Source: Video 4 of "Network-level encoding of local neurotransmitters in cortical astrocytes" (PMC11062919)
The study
The authors image calcium in astrocytes of mouse visual cortex (V1) while activating receptors for GABA or glutamate, either by adding drugs to the bath or by releasing a caged transmitter at one small spot with a laser, and compare the astrocytes' activity.

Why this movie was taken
It is the glutamate example for local release onto a single astrocyte; a companion movie uses GABA. An acute slice, with astrocytes expressing cytosolic GCaMP6f (brighter when calcium rises), is bathed in RuBi-glutamate (300 µM) and TTX, which blocks action potentials. Two-photon uncaging is ten 100 ms pulses, 100 ms apart. Left: raw fluorescence in grey. Right: the same field with calcium events detected by AQuA software overlaid, each colour an individual event. The white arrow (pointing to the uncaging site) and the word "glutamate" appear once uncaging has been done. Acquired at 1.4 Hz, every 2 frames combined, so about 1.4 s per movie frame; the paper's recordings last 5 min, with uncaging at 2.5 min. Scale bar 20 µm.

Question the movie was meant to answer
Does calcium activity in the astrocyte change after local glutamate release, and if so when, where and for how long?

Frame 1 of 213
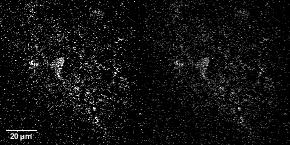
The astrocyte is at rest before any glutamate release: GCaMP6f is dim throughout, and no detected event overlies the cell. The brightest structure, about 10 µm across and tapering into a stalk, is probably the soma with a primary process. It stands out most likely because it holds more indicator per pixel, not because its calcium is high. The smaller bright spots around it are probably thicker branches or endfeet crossing the focal plane, and the faint haze between them would be fine processes too thin to resolve, which in other work make up most of an astrocyte's volume and contact its synapses.

Astrocytes take up glutamate through transporters and sense it through metabotropic receptors, mGluR3 and, especially in young animals, mGluR5. From other work, such receptors can drive IP3-dependent calcium release from the endoplasmic reticulum, and astrocytes also produce small, spontaneous calcium events in their processes without neuronal firing. With TTX blocking action potentials, spike-driven network input should be largely absent, though spontaneous vesicle release can continue.

The experiment asks whether one second-scale, local pulse of glutamate changes this background activity, and whether any change stays near the release site or spreads through the cell. A single frame cannot give the baseline event rate; the coming minutes will.

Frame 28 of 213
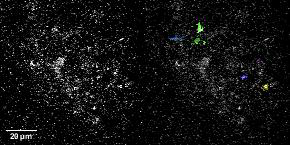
The astrocyte is spontaneously active before any glutamate release: calcium events appear one after another in different parts of its territory over about 37 s. Most cover roughly 3-10 µm, but two are larger: about 15 µm on the side away from the soma (frames 10-15) and a two-part event of about 18 µm above the soma (frames 25-27). Another site, on the far side, is marked from frame 19 to 25, so some events last 7-8 s. By frame 28 five separate patches are active, mostly above the soma and out on the far side.

The patches fall on the faint haze of fine processes. The soma itself carries no detected event, even when a process beside it is active around frames 20-24, so these rises stay local and do not become a cell-wide wave.

With spikes blocked, likely sources are spontaneous IP3-receptor release from the endoplasmic reticulum, or the calcium entry through TRP channels and efflux from mitochondria described for spontaneous microdomain events in other work (PMC8533159); the movie cannot separate them. The spread of counts and sizes is baseline fluctuation, against which the glutamate response must be judged.

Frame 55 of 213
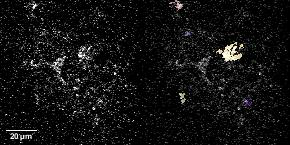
The astrocyte remains spontaneously active, and its baseline now includes its broadest patch so far. By frame 55, about 76 s in and before glutamate release, calcium has risen across roughly 16 µm of processes beside the soma, where raw GCaMP6f about doubles over its usual level, as it did in the larger earlier events. A smaller patch lit up at its outer edge about 5 s earlier. The rise may have recruited neighbouring processes, perhaps through calcium-sensitised IP3 receptors, but AQuA scores them as separate events, so independent release is equally possible.

The rise stops short of the soma, which still carries no detected event. The curved process leaving it, clearer around frames 41-51, supports its identification as the cell body.

Elsewhere, small patches come and go, with about five active at most. A site at the field's edge above the soma is active at frames 37, 46 and 55, suggesting a recurrent hotspot, possibly in a neighbouring astrocyte. A single event of this size after uncaging would therefore not prove a glutamate response.

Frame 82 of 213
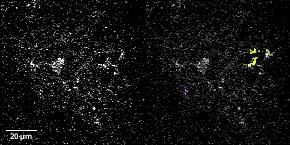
The astrocyte is still at baseline, at about 114 s and roughly half a minute before the expected uncaging, and its spontaneous calcium has returned to the same territory. The large event beside the soma was over by frame 57, within about 6 s. At frames 72-74, about 25 s after frame 55, calcium rises across some 24 µm of branching processes that overlap the earlier site, and this too is gone by frame 75. Such recurrence suggests a favoured domain, perhaps one rich in IP3 receptors whose endoplasmic reticulum must refill between releases, though two events cannot establish a rhythm.

Farther out, a smaller patch is marked at a dark gap's border from frame 73 to 78, and a new event of about 16 µm follows there by frames 79-82, so calcium at this site stays up or is renewed for about 13 s. The dark gap is probably an unlabelled neuron or vessel wrapped by the processes.

The soma still carries no detected event. Activity swings from one patch (frame 69) to six (frame 64), so any glutamate effect must outlast or exceed these bursts.

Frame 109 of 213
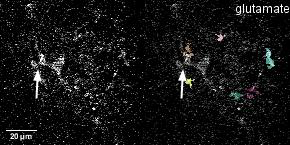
Glutamate has just been released, and calcium is rising in the process at the release site. By frame 109, about 152 s in and some 3 s after the arrow first appears at frame 107, raw GCaMP6f in the main process running toward the soma is about 1.5 times its baseline, already above anything it reached in the 106 frames before. Receptor-driven IP3 release could act this quickly. AQuA marks a patch just beyond the arrow tip and another a few micrometres to its side, but small events occurred there before too: near the tip at frames 97-103, and at the neighbouring site at frames 79-88 and 100-104. The patches alone would not show an effect; the climbing process is the better sign.

Four other patches lie roughly 30-60 µm away. At least two of those sites were already active by frames 106-107, so they are probably background, and six patches matches the baseline maximum.

Baseline stayed variable until the end: a roughly 20 µm event near the dark gap at frame 100 was over by frame 105, and a process touching the soma's far edge was active at frames 96-104. The soma itself still carries no clear event.

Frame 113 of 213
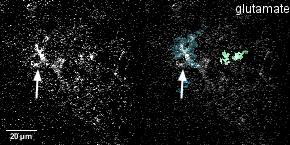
The astrocyte now raises calcium across a broad territory around the release site, its largest event so far and the best candidate yet for a glutamate response. The local patch seen at frame 109 peaked at frame 110 and was gone by 112. By frame 113, about 158 s in, a single event spans roughly 23-27 µm of branches and runs along the process toward the soma. Raw GCaMP6f there has climbed almost continuously since frame 109, to about 2.4 times baseline, so the rise began within about 3 s of uncaging and AQuA scored it only once it became broad.

A fast start followed by several seconds of build-up would fit metabotropic signalling, with IP3 accumulating until calcium-sensitised receptors open together, since uptake should clear the glutamate early in this climb.

Most distant patches from frame 109 ended by frame 112, which favours background. A small patch on the other side of the arrow is scored as a separate event. Another, across the soma and some 30 µm away, began at frame 111 and strengthened; it may be spontaneous or a signal carried through the cell. The soma stays without a clear event. Baseline bursts of 15-24 µm mean persistence or recurrence is still needed to settle cause.

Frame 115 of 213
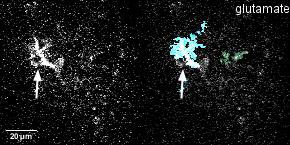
The astrocyte's calcium rise near the release site is still building at about 161 s, becoming stronger within the same branches more than spreading to new ones. Over about 3 s, GCaMP6f brightens along the main process, to about 3.7 times baseline, and along its side branches, and the scored event now spans some 30 µm, out to a thin distal branch. The portion nearest the soma is among the brightest, yet the soma shows no comparable rise. Its larger volume and calcium buffering or clearance may keep the signal from taking hold there. A build-up this long after a brief pulse fits continuing store release, amplified by calcium acting on IP3 receptors, better than glutamate still being present.

The event across the soma is fading while this one climbs. It was already strong when this one was weak, so it is unlikely to be a simple wave from here. The separate patch on the other side of the arrow peaked at frame 114 and is fading too, a further sign that it follows its own course.

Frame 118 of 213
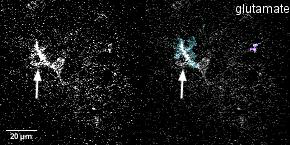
The astrocyte's large calcium event passed its peak around frame 115 and is now subsiding, with removal outpacing release, but calcium has not returned to rest. The scored signal drops sharply by frame 116 and then fades more slowly. The territory shrinks from the outside in: the thin distal branch fades and is no longer marked by frame 118, the side branches dim, and the main process stays brightest, still about three times its baseline. Thin processes have a high surface-to-volume ratio, so membrane pumps and exchangers probably clear them sooner. The main process was dim throughout the baseline, so indicator content does not explain its brightness: release or entry is probably still feeding it.

At about 165 s the scored event has lasted at least 7 s, only slightly longer than the 6 s large baseline event. Height separates it better: at its peak the territory reached about 2.9 times baseline, against 1.7-2.0 for the baseline's large events.

The soma is also slightly brighter at frames 115-118, by about 15%, though no event is scored there. The event across the soma ended by frame 116, and a small new patch farther out at frame 118 resembles background.

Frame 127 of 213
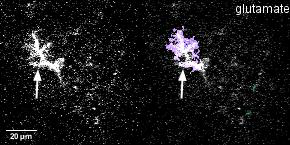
The astrocyte fires a second large calcium event in the same branches, which strengthens the case for a lasting glutamate response. The first event was no longer scored by frame 121, yet raw GCaMP6f in the main process stayed about 2.5 times baseline, so calcium sank to a raised level, not to rest. By frame 123, about 172 s in, it surges again. The new event peaks at frames 123-124, dims by frame 125, then rises higher by frame 127 to cover about 30 µm, including the thin distal branches. Bursts riding on a sustained elevation suggest repeated store release, probably with IP3 still raised, perhaps with calcium entry holding the level between bursts. Glutamate itself should be long gone.

This event also takes in the process just beyond the arrow tip and reaches the soma, where raw GCaMP6f climbs to about 1.6 times baseline at frame 127, so the cell body is no longer spared. Release nearer the soma, or calcium or IP3 diffusing along the process, could explain this.

Large baseline events recurred after about 25 s; here the gap is only a few seconds. Two patches about 20 µm beyond the soma came and went by frame 127, resembling background, so the strong response stays on the release side.

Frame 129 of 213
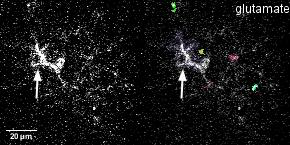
The astrocyte's second large calcium surge is ending, about 31 s after glutamate release, after taking in the cell body. Raw GCaMP6f fills the soma at frame 128, at about 1.8 times baseline, one frame after the branches peak; by frame 129 the soma's rim again stands out around a darker centre, probably the nucleus. AQuA's event stops near the soma's edge, so its overlay understates how far calcium rose. The one-frame lag would fit calcium or IP3 passing from the process into the soma.

Within about 3 s the scored event falls to a faint trace. Calcium drops first in the fine distal branches, repeating the order of the first event and consistent with quicker clearance by pumps in thin processes. The main process, however, stays about three times its baseline. The pattern is therefore two things together: brief bursts, probably store release that shuts itself off, on top of a sustained local elevation that does not.

By frame 129, five small patches are active, including one beside the soma and a weak one near the far end of its thin process. These could reflect signal passing through the cell, but no continuous rise links them, and the count lies within baseline range.

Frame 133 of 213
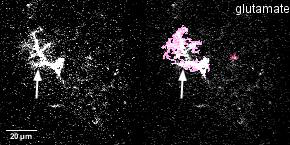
The astrocyte fires a third large calcium event, about 37 s after glutamate release, and this one takes in the soma more strongly than before. At frames 130-131 no event was scored in the release-side branches, but raw GCaMP6f in the main process was still over three times baseline, so the burst starts from a raised level. At frame 132 calcium rises weakly across the branches, main process and cell body within one 1.4 s frame, then surges by frame 133 over about 30 µm of branches plus the soma. The soma reaches about 1.9 times baseline, its dark centre fills and the base of its opposite process brightens. The centre may fill because calcium enters the nucleus, or through blur from bright surrounding cytoplasm.

Onset was too fast to show where the event began. A patch near the end of the opposite process strengthened at frames 130-131 and then ended, and a thin process some 24 µm away on the other side of the arrow brightened abruptly at frame 131. Either could share a trigger with the surge, but no continuous rise links them.

Three large bursts in one territory within 30 s, on an elevation absent before uncaging, make a lasting glutamate response more convincing.

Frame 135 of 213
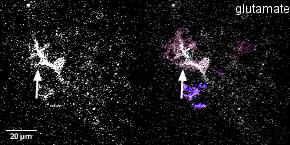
The astrocyte's third large calcium event is dying down about 39 s after glutamate release, just as calcium rises in a separate set of processes on the other side of the release site. The event is still strong at frame 134, then its scored signal falls sharply by frame 135. Fine branches fade ahead of the main process, as in the earlier bursts. The soma is falling too but remains about 1.7 times its baseline, so the cell body empties over several seconds.

The new rise begins at frame 134 and peaks at frame 135, over some 16 µm of branches, with raw GCaMP6f brightening there too. It follows the soma's surge by 1-2 frames and lies near the process leaving the soma toward it, so calcium or IP3 may have passed through the cell body. AQuA marks the nearby thin process at the same time, but raw GCaMP6f there had been high since frame 131, before the soma surged, which argues against one signal spreading outward from the soma. A hidden out-of-plane route, a spontaneous event or a neighbouring astrocyte remain possible.

The small patches beyond the soma still resemble background.

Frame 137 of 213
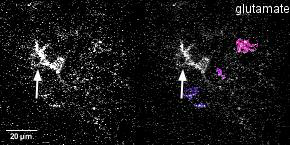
The astrocyte's third large burst is over as a scored event by frame 136, about 41 s after glutamate release, but the release-side main process remains more than three times its baseline and the soma about 1.4 times at frame 137. New activity has moved to the periphery. Beyond the soma, two patches that were faint at frame 135 strengthen together by frame 136 and hold at 137: one about 8-10 µm long close to the cell body, the other about 15 µm across, some 30 µm away at the dark gap's border, where raw GCaMP6f also brightens.

Following the somatic surge by about 4 s, they could reflect calcium or IP3 carried outward at roughly 8 µm/s, plausible for an astrocytic wave. But both strengthened in the same frame despite their different distances, and that border hosted a similar event at frame 100, so spontaneous release fits as well.

The event on the other side of the release site is fading, losing the part nearest the soma's process first, and shows no sign of spreading.

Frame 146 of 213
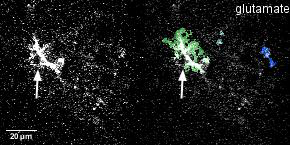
The astrocyte fires a fourth large calcium event in the release-side branches, about 54 s after glutamate release. The peripheral patches all ended by frame 139, leaving those branches without large events for about 12 s. Calcium then rises faintly across them at frame 145 and surges by frame 146 over some 25-30 µm, along the main process and into part of the soma, where raw GCaMP6f brightens too.

Since the first, these bursts have begun roughly 13-18 s apart. Such spacing would fit lingering IP3 signalling paced by store refilling and IP3-receptor recovery, though four events cannot prove an oscillator.

A patch a few micrometres across, between the branches and soma, is marked at frames 139-143, inside the territory that later lights up. It could be a local release site that helped trigger the burst, but the faint rise at frame 145 is already widespread, so no spread from it is seen. The patch about 40 µm beyond the soma began by frame 143, before the burst, so this burst did not cause it.

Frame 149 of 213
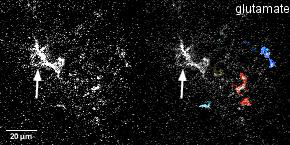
The astrocyte's fourth large calcium event peaks at frame 147 and is no longer scored by frame 149, about 59 s after glutamate release. As in earlier bursts, calcium falls in the fine branches before the main process. The soma fills in raw GCaMP6f at the peak, to about 1.8 times baseline, then falls over the next 3-4 s toward a level still roughly 1.3 times baseline. The main process settles near 3.3 times baseline, where it also stood before this burst. The rapid collapse fits store release that limits itself; the level beneath it implies a separate, continuing source, perhaps low-grade IP3-driven release or store-operated calcium entry.

As this burst fades, processes beyond the soma become active, much as they did after the third. A patch some 25 µm from the soma appears faintly at frame 147 and is strong by 148; a two-part event 28-37 µm away begins at 148 and strengthens at 149. The process leaving the soma toward that event is clearer at frame 148, so calcium or IP3 may have travelled along it. However, part of the site was already bright at frames 146-147, and a weak patch only 10 µm from the soma appears last, at frame 149, which argues against one simple outward wave.

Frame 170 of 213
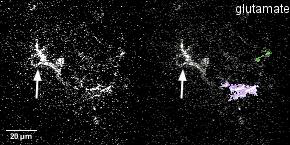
The astrocyte keeps calcium raised in its release-side branches about 80-90 s after glutamate release, but its bursts are slower and weaker and the soma joins less. The main process stays near three times baseline throughout. First, activity shifts beyond the soma: the weak patch beside it grows at frames 150-152 into a roughly 16 µm event around the soma's far edge, while the two-part event peaks alongside it, and both fade by frame 154. A 13 µm patch above the soma follows at frame 155.

On the release side calcium then rises in the outer branches (frames 156-161, about 10 µm), is faint along the main process by frame 163 and strongest at frames 164-166 over roughly 25 µm, and is no longer scored by frame 170. This fifth burst comes some 25 s after the fourth, adds less than a fifth to the main process's raised level, and brings only a slight rise in the soma. IP3 may be waning, so release recruits less of the cell.

A patch at frames 167-168 lies where, within about 3 s, calcium spans some 24 µm of processes. The soma's opposite process heads toward them, so spread through the cell is possible, but the soma shows no strong rise beforehand, favouring local release. Baseline events reached this size.

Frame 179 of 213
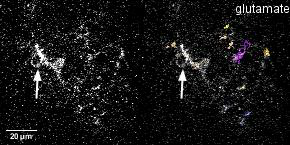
The astrocyte's activity is now scattered into many small, short-lived events, with no large burst in the release-side branches from frame 171 to 179, about 100 s after glutamate release. The main process nevertheless stays nearly three times as bright as before uncaging, declining slowly, so calcium there is still raised although AQuA scores little; a small patch on it at frames 172-174 is the only brief addition.

Beyond the soma, the large distant event, still strong at frame 171, ends by 173. A patch about 8 µm across follows at frames 172-175, and neighbouring processes light up in a 17 µm arc at frames 174-177, peaking at 176. Calcium or a messenger may have primed them, but the absence of a visible front favours independent release.

By frame 179 about nine patches are marked, including an 18 µm event beyond the soma. This exceeds the baseline maximum of six, and the level has been high for several seconds against an average of two to three before uncaging, suggesting a broader rise in excitability, although fragments of one event may inflate the count.

A faint event now covers the soma and base of the main process, while a small patch appears beside the outer branches. This could be the start of a sixth burst.

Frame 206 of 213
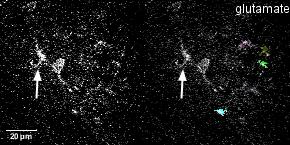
The astrocyte's release side shows a sixth, slow calcium rise and then comes down from its sustained elevation, between about 100 and 135 s after glutamate release. The faint rise at frame 179 did herald this event: calcium is up in the outer branches and main process by frame 183, strongest around 186-191, fading by 193 and gone by 197. It is scored for about 25 s, longer than the earlier bursts, but adds only about a fifth to the main process's raised level and barely touches the fine branches or soma, consistent with weakening IP3 drive.

Raw GCaMP6f in the main process then falls within about 10 s, from about three times baseline at frame 192 to about 1.9 times by frame 202. The soma and its opposite process hold steady meanwhile, so this is a local fall in calcium, not a loss of focus: whatever sustained the level is fading. Only a faint patch remains at the arrow tip at frames 197-201.

Beyond the soma activity stays high: a 22 µm cluster at frame 184, processes beside the dark gap at frames 189-190, and a roughly 13 µm ring with a neighbouring patch at frames 197-201, possibly wrapping an unlabelled cell. By frame 206 about four distant patches remain, within baseline range.

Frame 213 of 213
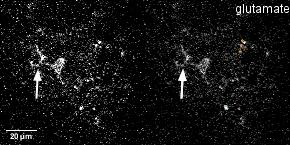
The astrocyte's release side becomes active once more before the recording ends, about 145 s after glutamate release. Calcium rises faintly along the main process at frame 208, is clear over some 10-15 µm at 209-211 and is no longer scored at 213. Raw GCaMP6f in the process had stayed near 1.9 times baseline even while no event was scored, and is still about 1.7 times at the last frame, so the elevation has shrunk but not ended. The rise spares the soma and never fills the branches as the first four bursts did, consistent with weaker IP3 drive or incompletely refilled stores.

A large event about 32 µm beyond the soma is strong by frame 208, before the main process, so it was probably released independently. About eight to ten patches at frames 209-211, against at most six in baseline, collapse to one fading patch by 213, showing how variable the activity remains.

Overall, a local elevation lasting over two minutes after a two-second stimulus, with repeated bursts on top, favours a lasting, mainly local glutamate response, probably through metabotropic receptors. Without a light-only control or receptor block, this single cell cannot prove cause or mechanism.

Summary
The astrocyte's processes carry local calcium events, probably fed largely by store release and ended by pumps and store refilling. Before glutamate (0 to about 149 s), with spikes blocked, it was already active: zero to six patches per frame, with occasional 15-24 µm events (about 17, 35, 76, 101 and 140 s) that raised their own territory to about twice its usual brightness, and no clear event filling the soma.

After uncaging, raw GCaMP6f in the main process at the release site climbed within about 3 s, reached 3.7 times baseline at 161 s and then did not return to rest. It sank to about 2.5 times, stayed near three times baseline until about 270 s, fell to 1.9 times by 283 s and was still about 1.7 times at the end. Bursts over about 30 µm of branches rode on this level at about 158-168, 172-180, 185-189 and 203-208 s; slower, weaker rises followed at 228-237, 250-275 and 291-297 s. Fine branches dropped within seconds of each of the first four bursts while the main process stayed high. The soma joined strongly in the second, third and fourth (1.8-1.9 times baseline) and stayed about 1.2-1.3 times baseline afterwards. Metabotropic receptors leaving IP3 signalling raised long after glutamate was cleared would fit, but the movie measures only calcium.

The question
Yes for the change, only partly for its cause. Calcium rises at the release site within about 3 s, spreads over nearby branches by 8-12 s and stays raised there for the remaining two and a half minutes, with four large bursts in the first minute (frames 113-120, 123-129, 132-135 and 145-148) and weaker rises later (frames 156-169, 178-196 and 208-212). Neither the height nor the duration occurs in the 106 baseline frames, and the soma's opposite process and distant bright spots show no matching jump, so focus drift does not explain it. The end is uncertain because calcium had not returned to baseline.

Cause is not proven. In the companion GABA recording, of what appears to be the same astrocyte, the same kind of stimulus also raises calcium at the release site within about 3 s, as one event of about 20 s that decays to about 1.4 times baseline within about 70 s. A local rise is therefore not unique to glutamate; the repeated bursts and the long plateau are what differ between these two trials. There is no light-only control, so laser effects remain possible. Beyond the soma, events did not increase in the first 50 s but became more frequent later, from one to two patches per frame to about three or four; whether glutamate caused this is unresolved.

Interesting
1. Calcium has two components: brief bursts and a plateau lasting about two minutes. Event detection alone shows the bursts and misses most of the plateau. Bursts could be self-limiting IP3-receptor release, with the plateau fed by continued low-level release or store-operated entry. Confidence is high for the pattern, low for the mechanism. Test with light-only controls, IP3R2 knockout, external calcium removal or Orai block, and mGluR3 or mGluR5 blockers; mGluR5 is reported absent from healthy adult astrocytes (PMC8952801), so age matters.

2. The first four bursts come 13-18 s apart and later ones 25 s or more apart and much weaker; the soma joins in bursts two to four but only slightly in the first, fifth and sixth. Waning IP3 drive and a threshold set by the soma's volume or buffering could explain both. Confidence is moderate for the pattern, low for the cause. Test with graded uncaging, an IP3 sensor and an endoplasmic-reticulum calcium sensor.

3. Processes beyond the soma strengthen within seconds of the third and fourth bursts (frames 134-137 and 147-152), and distant events become more frequent late in the recording. Signals may cross the cell or pass to a neighbour, though some patches began before the burst and no continuous front appears. Confidence is low. Test by comparing event timing with shuffled data across many cells, with light-only controls and gap-junction block or connexin deletion.

